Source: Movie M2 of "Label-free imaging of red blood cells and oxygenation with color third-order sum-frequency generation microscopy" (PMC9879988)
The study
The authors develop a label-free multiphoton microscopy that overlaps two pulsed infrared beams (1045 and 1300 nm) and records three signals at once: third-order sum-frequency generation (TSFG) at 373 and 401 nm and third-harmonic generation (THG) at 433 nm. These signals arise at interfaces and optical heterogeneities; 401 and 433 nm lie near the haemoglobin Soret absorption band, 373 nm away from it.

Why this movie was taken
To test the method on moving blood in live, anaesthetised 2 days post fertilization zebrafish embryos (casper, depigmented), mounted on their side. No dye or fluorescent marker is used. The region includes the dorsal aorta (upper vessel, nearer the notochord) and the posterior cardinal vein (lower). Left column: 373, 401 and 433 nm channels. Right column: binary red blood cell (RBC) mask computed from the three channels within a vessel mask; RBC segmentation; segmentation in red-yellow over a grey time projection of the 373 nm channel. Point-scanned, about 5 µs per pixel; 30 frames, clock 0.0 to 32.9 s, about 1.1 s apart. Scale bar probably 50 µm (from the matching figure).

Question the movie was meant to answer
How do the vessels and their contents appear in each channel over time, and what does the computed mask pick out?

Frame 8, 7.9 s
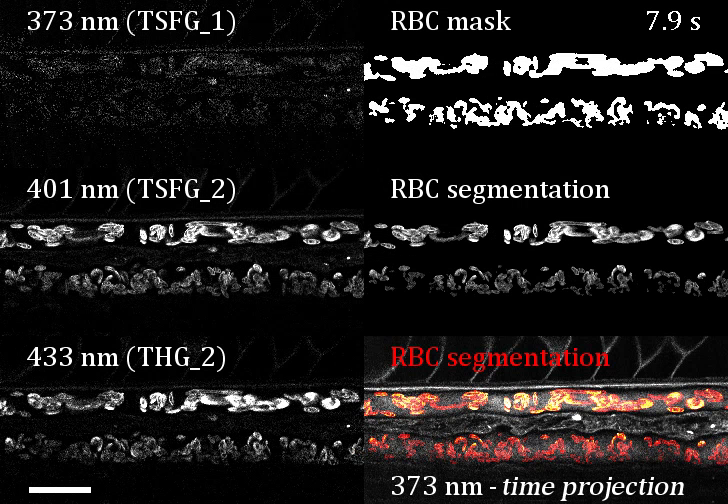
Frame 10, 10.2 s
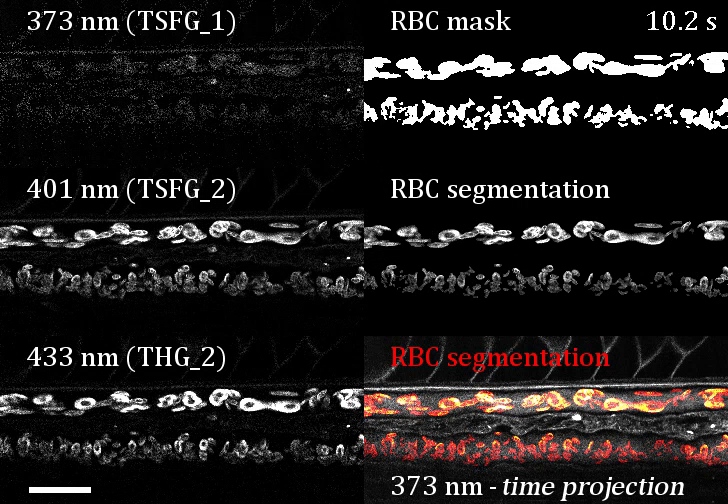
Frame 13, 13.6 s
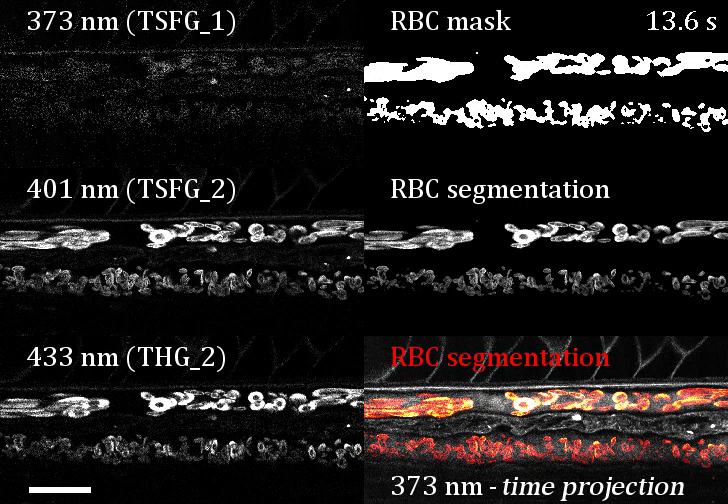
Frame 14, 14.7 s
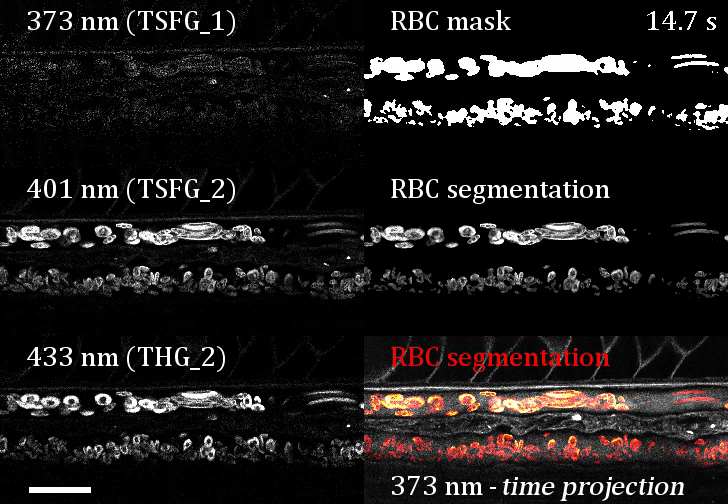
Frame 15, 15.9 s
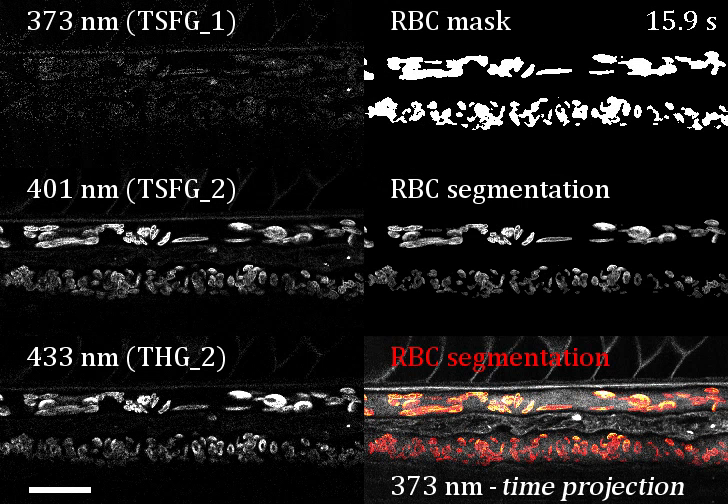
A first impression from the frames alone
One red cell may be imaged more than once in a single scan. Seen: dumbbells with two rounded ends and a stretched middle (5.7, 10.2, 18.1 s), a tightly folded zigzag (19.3 s) and a streak with a compact head and forked end (30.6 s). Inference: if the beam steps slowly along the aorta with the flow, and pulsatile flow is slower than the beam, then faster, then slower again, a cell can be passed by the beam, overtake it and be passed again. That cell would leave up to three images, the middle one reversed, joined by stretched parts where speeds matched. The notes treat these shapes as one stretched cell or two overlapping cells, but not as duplicates. If true, aortic cell counts and apparent crowding are inflated in a phase-dependent way that segmentation cannot repair. Two genuine neighbouring cells remain a simple alternative.

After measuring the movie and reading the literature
Slow scan may image one blood cell twice
In the pulsing artery of a zebrafish embryo at least two blood-cell images are two mirror-like halves joined by a waist, which would arise if blood briefly outran the slowly stepping laser so that one cell was scanned twice, although two touching cells are not fully excluded.

What is untested comes first. Blood speed was not measured in this fish, the scan could not be reversed, two adjacent cells were not fitted as a model, and my population test for mirrored order failed to be specific.

The aorta contains objects with two rounded ends joined by a thinner bridge, in both raw 401 and 433 nm panels. I examined five by hand. Frame 10 is cleanest: one outline, 15 px thick, narrowing to 6 and widening to 12, a dark centre in each end, and a bright bridge without a closing edge. Frame 21 is a bow-tie. In these 2 of 5 a model in which the beam enters a cell, turns and leaves by the same edge beats any single-peaked outline (RMSE 1.02 vs 1.62; 0.99 vs 2.43 px), with the same acceleration, 10-24 mm/s2. In the other 3 of 5 the single-peaked outline fits better; frame 6 is contaminated by a neighbour. The frame 18 zigzag is a cluster of narrow cells.

The geometry makes overtaking feasible. The beam steps along the vessel, and Table T1 implies 0.63-0.95 mm/s. Published aortic speeds at this age peak near 2.5 mm/s, 1.5 mm/s in a similar anaesthetic dose. Blood should therefore outrun the beam in systole; this is inference.

Controls are mixed. The vein gave no waists against 36 in the aorta, but touching cells also make waists: non-crossing simulation 6, crossing 12-17, with crowding unmatched. Arrested aortic cells are round. Mirror-like centres in the aorta (0.60 per frame) were nearer the non-crossing simulation (0.50) than crossing ones (1.20-1.60), and flipped and unflipped surroundings matched equally. The sequence of narrow then stretched cells does not discriminate between simulations.

The claim of inflated counts is not supported. In a kinematic model many images may be repeats (34-84% at a 1.5 mm/s peak), yet images per scanned length stay at 0.70-1.04 of true density, because other cells are missed. If folding occurs, it would corrupt cell identity and local crowding rather than the total.

The source paper reports elongation from pulsed flow, not duplication in the passages read. Elongation and shortening by scan direction are published for THG blood imaging (PMC4059650) and as a size law. What remains new is the folded form, in two objects from one embryo. At least one cell imaged twice: about 75%; routine triple imaging: about 40%. Reversing or rotating the slow axis would decide it.

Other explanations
1) Two real neighbours touching or overlapping: about 22%. For: the non-crossing simulation gives 6 waists in 30 frames, frames 6, 17, 28 are not decided, no two-cell fit was run. Against, frames 10 and 21 only: near-symmetric profile, and in frame 10 a long bright bridge with no closing edge. 
2) One cell stretched once: single-peaked outline; does not fit frames 10 and 21, fits smooth ovals and frames 17 and 28 better. It is probably right for many streaks. 
3) Real cell deformation or tethers: arrested aortic cells in Fig. 3d are round, vein has no waists. Under 3%; cells under flow were not imaged fast. 
4) Narrow cells from backflow rather than overtaking: weak retrograde flow is published; individual cell widths were not measured, so this remains open. It would not itself make a two-centred dumbbell at the beam's matching speed. 
5) Display or segmentation artefact: disfavoured, same shapes in both raw channels.

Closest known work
Nearest: PMC4059650 (passages opened), THG of blood: cells moving with added scan lines are elongated, against them shorter, and shapes are 'optically deformed' by flow and scanning. Same contrast and artefact family; repeated imaging not found in the passages read. 
PMC6610068 (passages opened): Dapp = D*Vscan/(Vscan - V), size tends to infinity as speeds match; the passages read treat constant speed. 
PMC1955438 (passages opened): fixed-line scans of zebrafish aorta with elongated and compressed cells across a beat; source of speeds used. 
PMC9022085 (passages opened): line-scan modelling, same size law. PMC9251365 (passages opened): 2 dpf aortic peak speeds 1.7-2.7 mm/s. 
PMC13289718 and PMC6201912 (search results only, not opened): general rolling-shutter or intraframe motion distortion. 
Left as new: only the mirror-duplicate (folded) form in pulsatile blood, supported here by 2 objects.

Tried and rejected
Results against or not supporting the reading: 
- Mirror test of cells outside stretched zones: flip 0.524 vs null 0.485, p=0.055; crossing simulations p<0.001. 
- Second version: flip p=0.014, but unflipped equally high (p=0.010, difference -0.005), so not specific to mirroring; crossing simulations show 0.07-0.15 difference. 
- Mirror-like centres above 0.75: aorta 0.60 per frame, non-crossing simulation 0.50, crossing 1.20-1.60. 
- Texture profile around narrow-cell zones: stretch follows at +50 to +70 px (-0.36 +/- 0.12), no clear trough on the left. Not discriminating: non-crossing simulations also reach stretch at +80 to +100 px and one crossing simulation (cross15) shows no trough. 
- Heartbeat folding: 2.09 or 2.97 Hz depending on line time, 11-12% variance vs largest of 15 shuffles 9.5%; weak, not used. 
- Aortic waists (36) exceed every simulation (6-17), so the simulated crowding is not matched. 
- Inflated total count: kinematic model gives 0.70-1.04 of true density.

